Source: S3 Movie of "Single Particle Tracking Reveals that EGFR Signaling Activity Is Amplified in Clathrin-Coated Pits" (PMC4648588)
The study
The authors track single EGFR particles in the basal plasma membrane of living MCF-7 cells by TIRF microscopy at 37°C, to relate receptor mobility and self-association to signalling activity.

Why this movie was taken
It provides two-colour data on the receptor itself. Serum-starved cells express EGFR with an extracellular SNAP-tag, labelled with equal amounts of two dyes, Cy3 and Alexa488, so both colours report the same receptor. Top row: no EGF. Bottom row: after 10 min with 16 nM EGF; whether it is the same cell is not stated. Left column: Cy3. Middle: Alexa488. Right: overlay, apparently Cy3 red and Alexa488 green. The printed clock runs from 0.0 to 10.0 s (150 frames, about 15 per second per channel; excitation alternates between colours). Scale bar 5 µm. Alexa488 is less photostable than Cy3 (average lifetime about 13 s versus 30 s or more), so intensity and contrast changes in that channel can come from bleaching.

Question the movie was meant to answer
How are the receptor particles distributed, how do they move, and how far do the two labels coincide, with and without EGF?

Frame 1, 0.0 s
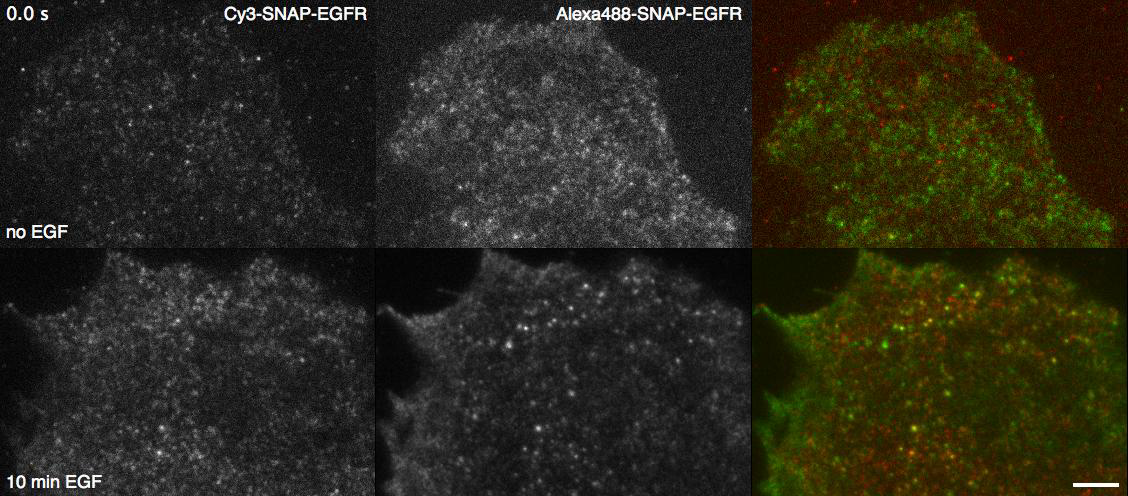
EGFR is a single-pass receptor tyrosine kinase. From other work, EGF binding stabilises its dimers, the kinase domains activate each other, and the phosphorylated tails recruit adaptors such as Grb2; active receptors also gather in larger clusters and clathrin-coated pits and are internalised. TIRF shows the basal membrane plus roughly the first hundred nanometres of cytoplasm. Because the two dyes label the same receptor at random, a monomer carries only one, about half of fully labelled dimers carry both, and larger clusters nearly always do. Coincidence therefore reports association, although crowding can produce it by chance.

Without EGF, the starved cell spreads its receptors over the whole basal membrane as dense, mostly dim particles, and Cy3 and Alexa488 largely occupy separate positions, as expected if most are monomers or small groups. Cy3 spots beyond the cell edge are probably dye on the glass.

After 10 min of EGF, receptors are gathered into sparser, brighter Alexa488 puncta over a faint diffuse pool, and many coincide with Cy3. These are multi-receptor assemblies, possibly clusters, coated pits or endosomes just beneath the membrane. Display scaling and possibly different cells limit brightness comparisons. Mobility cannot be judged yet.

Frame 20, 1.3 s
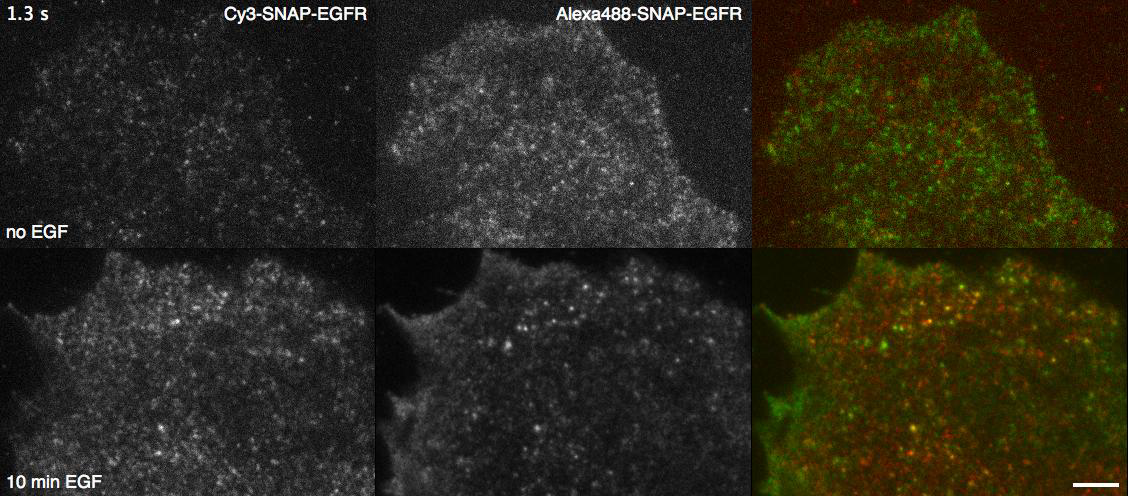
Unliganded receptors divide into a mobile and a held fraction. In the starved cell part of the fine pattern rearranges within a few tenths of a second in both dyes, while the cell outline stays put, so receptors are moving and not the cell; lateral diffusion is the likely cause. Noise in these dim frames exaggerates the turnover, however: beyond the change from one frame to the next, about two thirds of the fine contrast survives for a second, far more than a freely diffusing pool would leave. Many particles are therefore slow or confined, including one Alexa488 particle inside the sloping margin. In other work, too, EGFR is a mixture of freely diffusing, confined and immobile receptors before ligand is added (PMC10170156). Adhering dye or autofluorescence could supply some of the fixed sites.

After EGF, the bright Alexa488 puncta keep nearly the same positions, and most stay paired with Cy3. Persistent pairing argues against chance overlap and fits receptors held together, probably by coated pits or other anchored assemblies. Dimmer Cy3 particles still rearrange, so a mobile pool remains. The broad Alexa488 punctum nearest the concave margin shows little Cy3, so not every punctum is a proven multi-receptor assembly; autofluorescence is possible.

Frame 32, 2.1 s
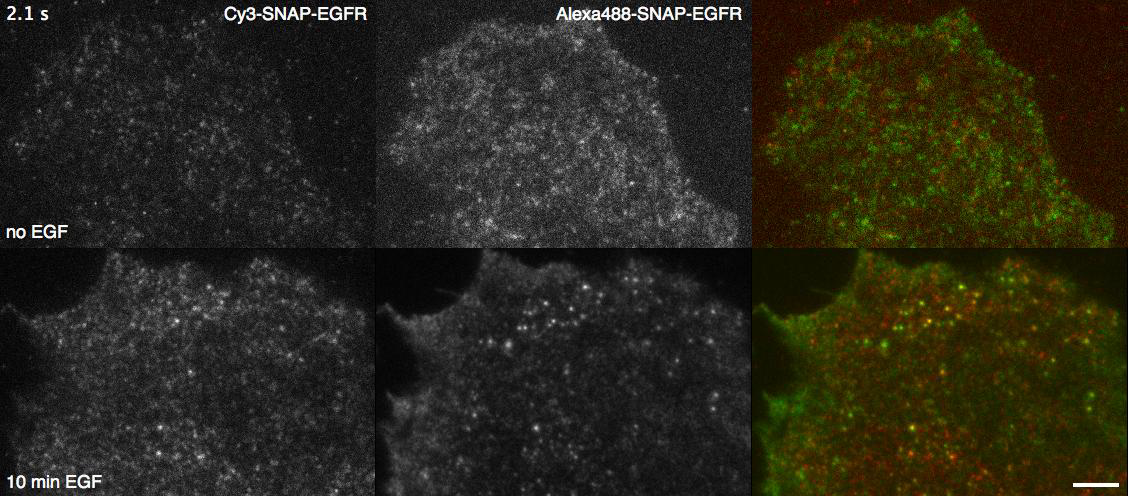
An assembly of EGF-treated receptors comes into view in the sparse central region with both labels together. Its Cy3 and Alexa488 signals strengthen in step from about 1.5 s while the particle shifts by roughly 0.4 µm, then slows by the end of the interval. Two dyes on different receptors rising together point to one multi-receptor object, perhaps a pit gathering receptors or a vesicle approaching the basal membrane, rather than to a single receptor captured at a waiting site or to one dye unblinking. Two neighbouring puncta near the cell's far side also brighten in Alexa488 by 2.1 s, at sites already faintly marked. The main Alexa488 puncta behind the front margin and two bright Cy3 particles deeper in the cell keep their places, while dim Cy3 particles around them keep rearranging.

Without EGF, dim particles again partly exchange positions between frames, and the two labels remain largely separate. The Alexa488 particle inside the sloping margin remains fixed, and a straight row of Cy3 receptors is becoming visible in the interior. Some confinement therefore does not require added ligand, although nonspecifically stuck dye could imitate the fixed particle.

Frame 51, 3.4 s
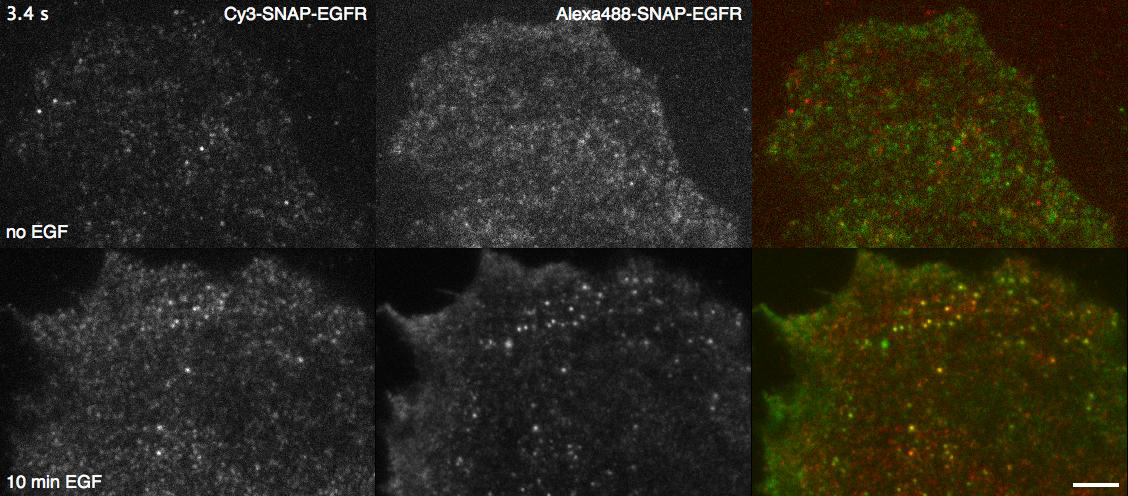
EGF-treated receptors stay gathered in assemblies, and some of these gain signal in both labels. The Alexa488 puncta behind the front margin largely keep their arrangement, most of them paired with Cy3. The central particle, carrying both labels, about doubles in Cy3 and in Alexa488 by 3.4 s as it creeps a few tenths of a micrometre. It therefore contains at least two receptors and behaves as one object; receptor recruitment or movement closer to the glass would both brighten the two dyes together. Dim Cy3 particles around these sites still rearrange.

Without EGF, a few bright Cy3 particles stand out from the rest. One inside the sloping margin flickers at a fixed site from about 2.2 s. Near the opposite margin one appears almost at once at about 2.4 s and then stays put, while a second, some 2.3 µm away, has kept its site since the start and varies in brightness. Abrupt appearance at fixed brightness fits a single dye becoming visible or a receptor arriving and stopping. None has a clear Alexa488 partner, so immobility alone does not demonstrate clustering; adhering dye remains possible. The Alexa488 pattern loses contrast, as bleaching would predict, so this is not evidence of receptor loss.

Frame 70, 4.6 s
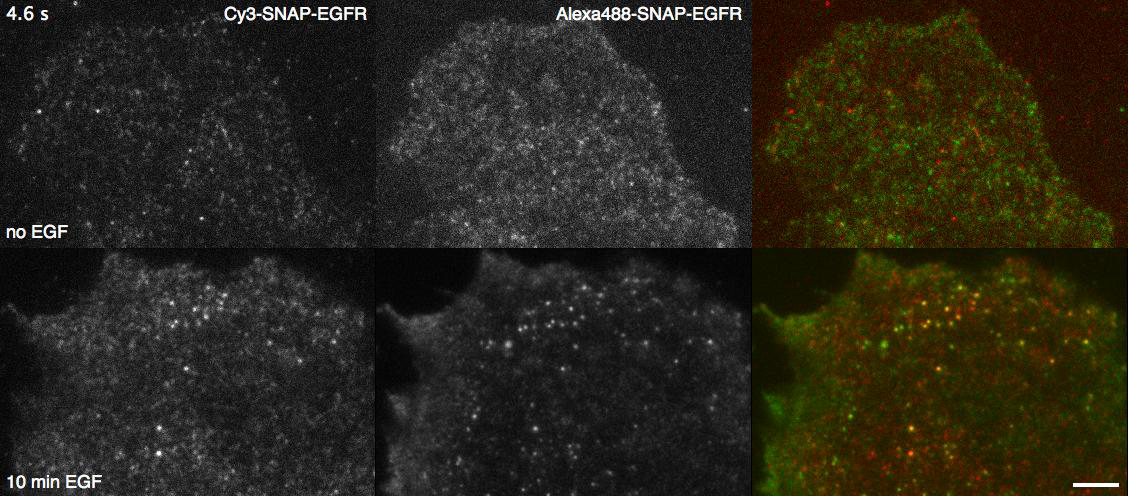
Not every EGF-receptor assembly is anchored. A bright Alexa488 punctum with only weak Cy3 appears between 3.6 and 4.0 s in the thinly populated area behind the front margin and then travels several tenths of a micrometre. Such a rapid appearance followed by directed drift could be a vesicle entering the TIRF field, though the frames do not show its origin. The central two-label particle has meanwhile moved by about half a micrometre since 2.1 s; its labels fluctuate but neither is lost. Most puncta behind the front margin and both deeper Cy3 assemblies keep their places, and dim Cy3 particles keep rearranging around them.

Without EGF, Cy3-labelled receptors line up in a straight row about 2.7 µm long in the cell interior, now clearer than before. Receptors may be confined to, or slide along, a membrane fold, tubule or underlying fibre; no equally clear row shows in Alexa488, which leaves adhering or Cy3-specific material possible. Two held Cy3 particles vanish in single steps, near the opposite margin at 3.6 s and inside the sloping margin at 4.3 s, as expected if one dye bleaches or one receptor leaves. The Alexa488 particle inside the sloping margin is still fixed, and a more central one holds its site before dimming by 4.6 s.

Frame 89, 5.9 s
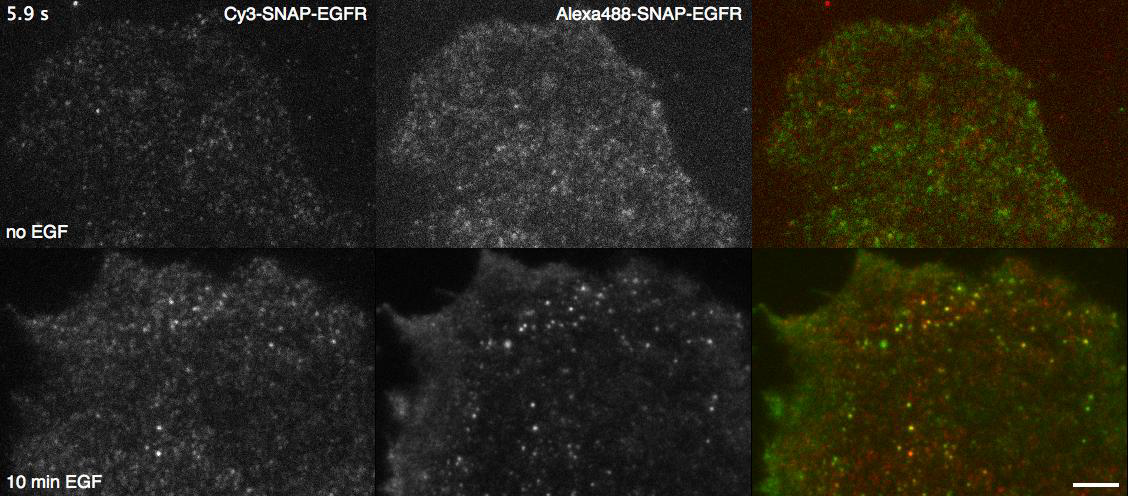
Receptor assemblies in the EGF-treated cell now differ clearly in what they do. In the sparse central region the two-label particle loses Cy3 and Alexa488 together from about 4.7 s while moving back along its earlier path. Loss of both dyes in step makes blinking or bleaching of one dye a poor explanation; movement away from the glass, or dispersal of its receptors, fits better, though neither is resolved. The travelling Alexa488 punctum has moved about 0.7 µm since 4.0 s and slows. Near the concave margin two bright puncta have drawn closer, from about 0.8 to 0.6 µm, and the nearer one clearly carries Cy3. Other puncta behind the front margin, the paired Alexa488 puncta near the far side and the two deeper Cy3 assemblies hold their sites.

Without EGF, a bright Cy3 particle near the margin opposite the sloping edge, fixed since the start, vanishes within two frames at 5.0 s. Such an abrupt loss in place suggests a dye bleaching, though release from confinement would look similar. The fixed Alexa488 particle inside the sloping margin drops to about two thirds of its brightness around 5.3 s but stays, as if it carries several dyes and loses some. The Cy3 row persists, and the labels remain largely separate elsewhere.

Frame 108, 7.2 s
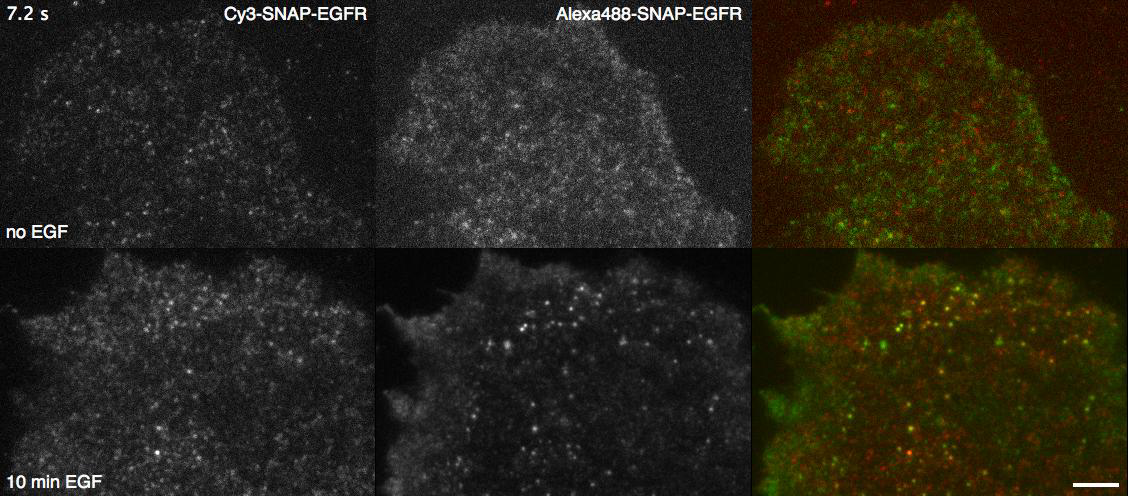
EGF-receptor assemblies can leave and regain visibility as whole objects. In the sparse central region a two-label particle brightens again at about 6.5-7.1 s on the earlier path, Cy3 and Alexa488 together. If it is the same one, the shared recovery fits up-and-down movement in the TIRF field, or receptors regathering, better than blinking of a single dye. Another Alexa488 punctum grows in place behind the front margin toward the far side: absent in the first seconds, faint by 5.9 s and distinct by 6.5 s, with little Cy3. It could be a forming assembly or an organelle settling toward the membrane. The two close puncta near the concave margin continue to approach and keep Cy3. Most others, including the far-side pair and both deeper Cy3 assemblies, keep their sites.

Without EGF, some receptors stay confined while others diffuse. One interior Alexa488 particle holds its site from 5.9 to 7.2 s, and another sharpens at 6.3 s and fades in place by 7.0 s. A small interior group carries both Cy3 and Alexa488 throughout, so a few assemblies may exist before EGF is added; adhering dye, autofluorescence or crowding could look similar. The straight Cy3 row also remains. Elsewhere, the dim pattern keeps partly rearranging and the labels stay mostly separate.

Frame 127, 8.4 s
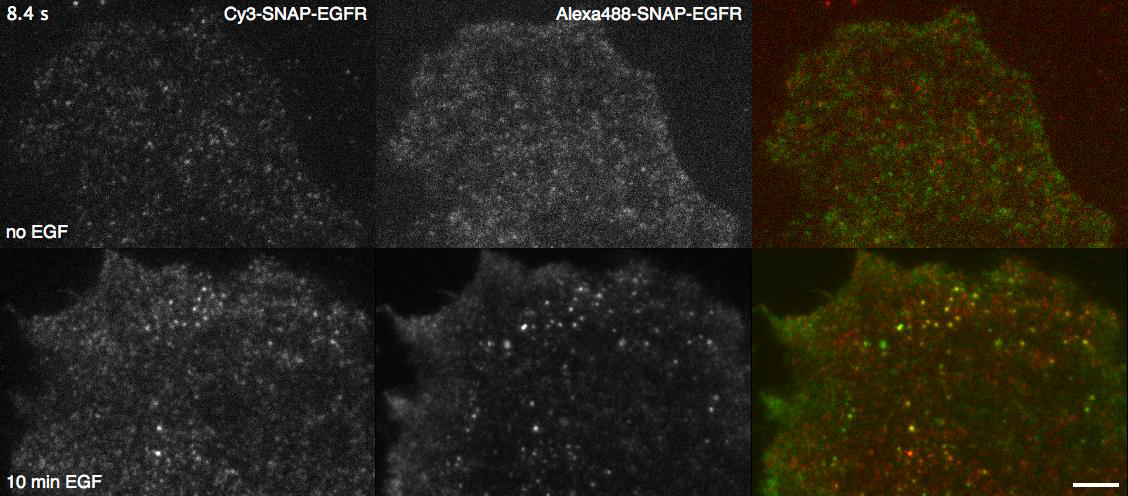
Two EGF-receptor assemblies come into near contact. The pair of bright puncta near the concave margin, about 0.8 µm apart at the start, closes from 0.6 to 0.4 µm in this interval, and both carry Cy3 as well as Alexa488. Whole assemblies can therefore move laterally over seconds, as vesicles or mobile clusters might; their images touch, but fusion is not shown. The broad punctum still nearer the margin has almost no Cy3 and scarcely fades, which keeps autofluorescence likely there. A punctum high behind the front margin also creeps sideways, while most others and both deeper Cy3 assemblies stay at their sites with both labels. The Alexa488 punctum that grew toward the far side persists. The central particle fades once more in both labels.

Without EGF, receptors remain a mixture of rearranging and held particles, with the labels mostly separate. The small interior group loses its Cy3 partner at about 7.4 s while its Alexa488 stays, probably by bleaching of a Cy3 dye. The fixed interior Alexa488 particle dims late in the interval. The Alexa488 signal keeps declining across the cell, so bleaching is the likeliest cause, rather than disassembly.

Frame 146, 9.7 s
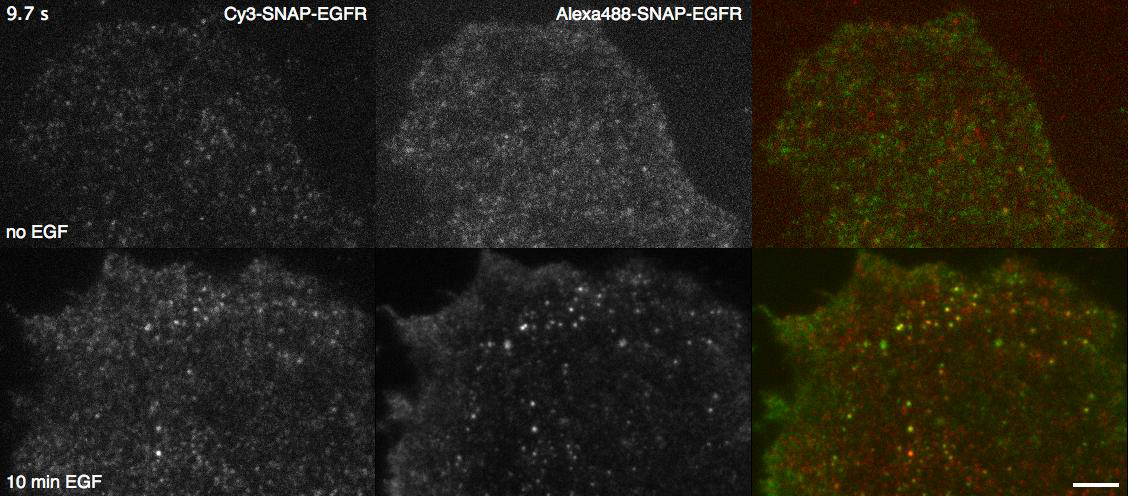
EGF-bound receptors remain gathered, now with two assemblies side by side. The pair near the concave margin stays about 0.4 µm apart with strong Cy3 and Alexa488 on both, so each probably contains several receptors; they have not visibly fused. The broad punctum beside them still shows little Cy3, so autofluorescence remains possible there. Elsewhere behind the front margin most Alexa488 puncta keep their arrangement and are paired with Cy3, and both deeper Cy3 assemblies hold; the one deeper in the cell has reached its highest Cy3 signal of the record. Such a gain despite bleaching would fit recruitment of receptors or a small movement toward the glass. Dim Cy3 particles keep rearranging, so a mobile pool coexists with the held one.

Without EGF, the long-lived Alexa488 particle inside the sloping margin fades to background by about 9.3 s after stepwise losses, as bleaching of a few dyes would produce. A nearby Alexa488 particle brightens by the end of the interval at a fixed site, and another in the interior has kept its place for seconds. They probably mark a small confined fraction, although adhering dye could look similar. The straight Cy3 row persists, while Alexa488 in the small interior group declines, consistent with continued bleaching.

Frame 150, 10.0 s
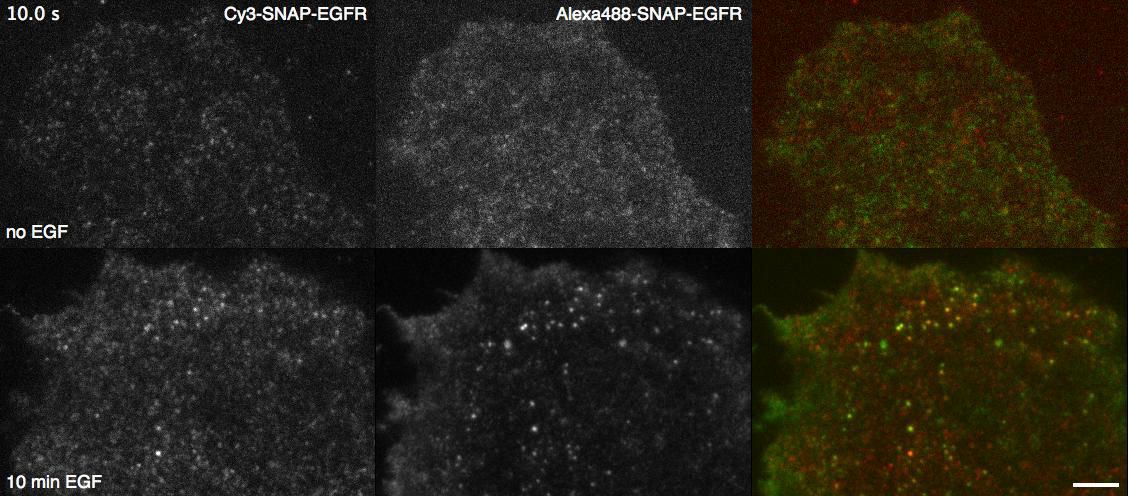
EGF-bound receptors remain in their assemblies to the end of the record. Most Alexa488 puncta behind the front margin do not shift in these last frames and are paired with Cy3, and both deeper Cy3 assemblies stay in place. The close pair near the concave margin keeps both labels; the broad punctum beside it still lacks a clear Cy3 partner. Dim Cy3 particles keep rearranging between these sites.

Without EGF, part of the receptor pattern keeps exchanging positions and part is held, with the labels largely separate. The Alexa488 particle that brightened near the sloping margin is still present at 10.0 s, as is the straight Cy3 row, while Alexa488 in the interior group is faint, probably through bleaching.

Over ten seconds, then, both conditions contain mobile and confined receptors, but persistent two-label assemblies are far more evident after EGF. That fits ligand-driven clustering, with most assemblies anchored, possibly in coated pits, and a few moving as units. The movie shows neither receptor phosphorylation nor completed internalisation.

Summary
EGFR diffuses in the plasma membrane; from other work, EGF stabilises its dimers, activates their kinases and promotes clustering and endocytosis.

Without EGF, the starved cell spreads dense, mostly dim receptors over its basal membrane (0.0 s). Part of their fine pattern rearranges within tenths of a second, as diffusion would do, but about two thirds of the frame-to-frame contrast survives a second, so many particles are slow or held. One Alexa488 particle inside the sloping margin stays fixed, dimming in steps until about 9.3 s. A straight row of Cy3 receptors, 2.7 µm long, marks the same interior line from about 1 s to the end. In-cell Alexa488 signal falls by about a quarter, probably through bleaching.

After 10 min of EGF, receptors already occupy bright puncta over a dim mobile pool. Most puncta behind the front margin and two deeper assemblies hold their sites from 0.0 to 10.0 s. A few move as units: two near the concave margin draw together from 0.8 to 0.4 µm, one Alexa488 punctum appears at about 3.8 s and travels 0.7 µm, and a central two-label particle rises, fades and probably returns. Coated pits, clusters or shallow endosomes could hold these receptors.

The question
The movie answers largely. Without EGF, about a fifth of the brightest Alexa488 particles lie on Cy3, against 8-10% by local chance. With EGF, about nine tenths do, against about 10-15% by chance, throughout the record. This supports multi-receptor assemblies after EGF, and a few before it, such as a small interior group carrying both labels until 7.4 s. Coincidence is incomplete: a broad punctum near the concave margin keeps little Cy3. Alexa488 puncta after EGF persist longer than particles without EGF, but the Cy3 patterns lose contrast at similar rates, so the difference in mobility is less clear than that in clustering.

The movie does not give reliable diffusion coefficients or cluster sizes, because particles are crowded and dim. Each condition is one field, possibly of different cells, with unknown display scaling and unequal bleaching. It cannot link mobility to signalling. In the study's companion clathrin movie, about 63% of the brightest EGFR particles after EGF lie on clathrin, against 4% by chance, which supports coated structures as one holding site; other work also finds EGFR captured at clathrin sites after EGF (PMC11188102).

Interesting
1. After EGF, several assemblies keep or gain signal in both labels while diffuse Alexa488 falls by about a third (0.0 versus 10.0 s). They may recruit mobile receptors, replacing bleached ones. Low to moderate confidence: movement toward the glass could do the same, though not all puncta gain. Test with raw intensities, unlabelled cells and photobleaching of single puncta.

2. A central assembly changes both labels together: up from 1.5 to 3.4 s, down from 4.7 to 5.9 s, and up again at 6.5-7.1 s, moving about half a micrometre. The shared change is clear and argues against blinking of one dye; whether it is axial movement or receptor exchange is not. Identity across the gap is probable. Test with clathrin or early-endosome markers and varied TIRF depth.

3. Without EGF, Cy3 receptors trace a straight line in the interior. A membrane fold, tubule or underlying fibre may confine them before ligand arrives. The line is clear in this field, its cause is not, and no equally clear row shows in Alexa488. Test with membrane and actin markers and both dye orders.

4. EGF-treated puncta concentrate behind the front margin and deeper in the cell, leaving a sparse central region. Local endocytic machinery or cortical actin may set where receptors gather. The pattern is clear here, its cause uncertain, as membrane distance from the glass also matters. Test with membrane, clathrin and actin markers, and the same cell before and after EGF.

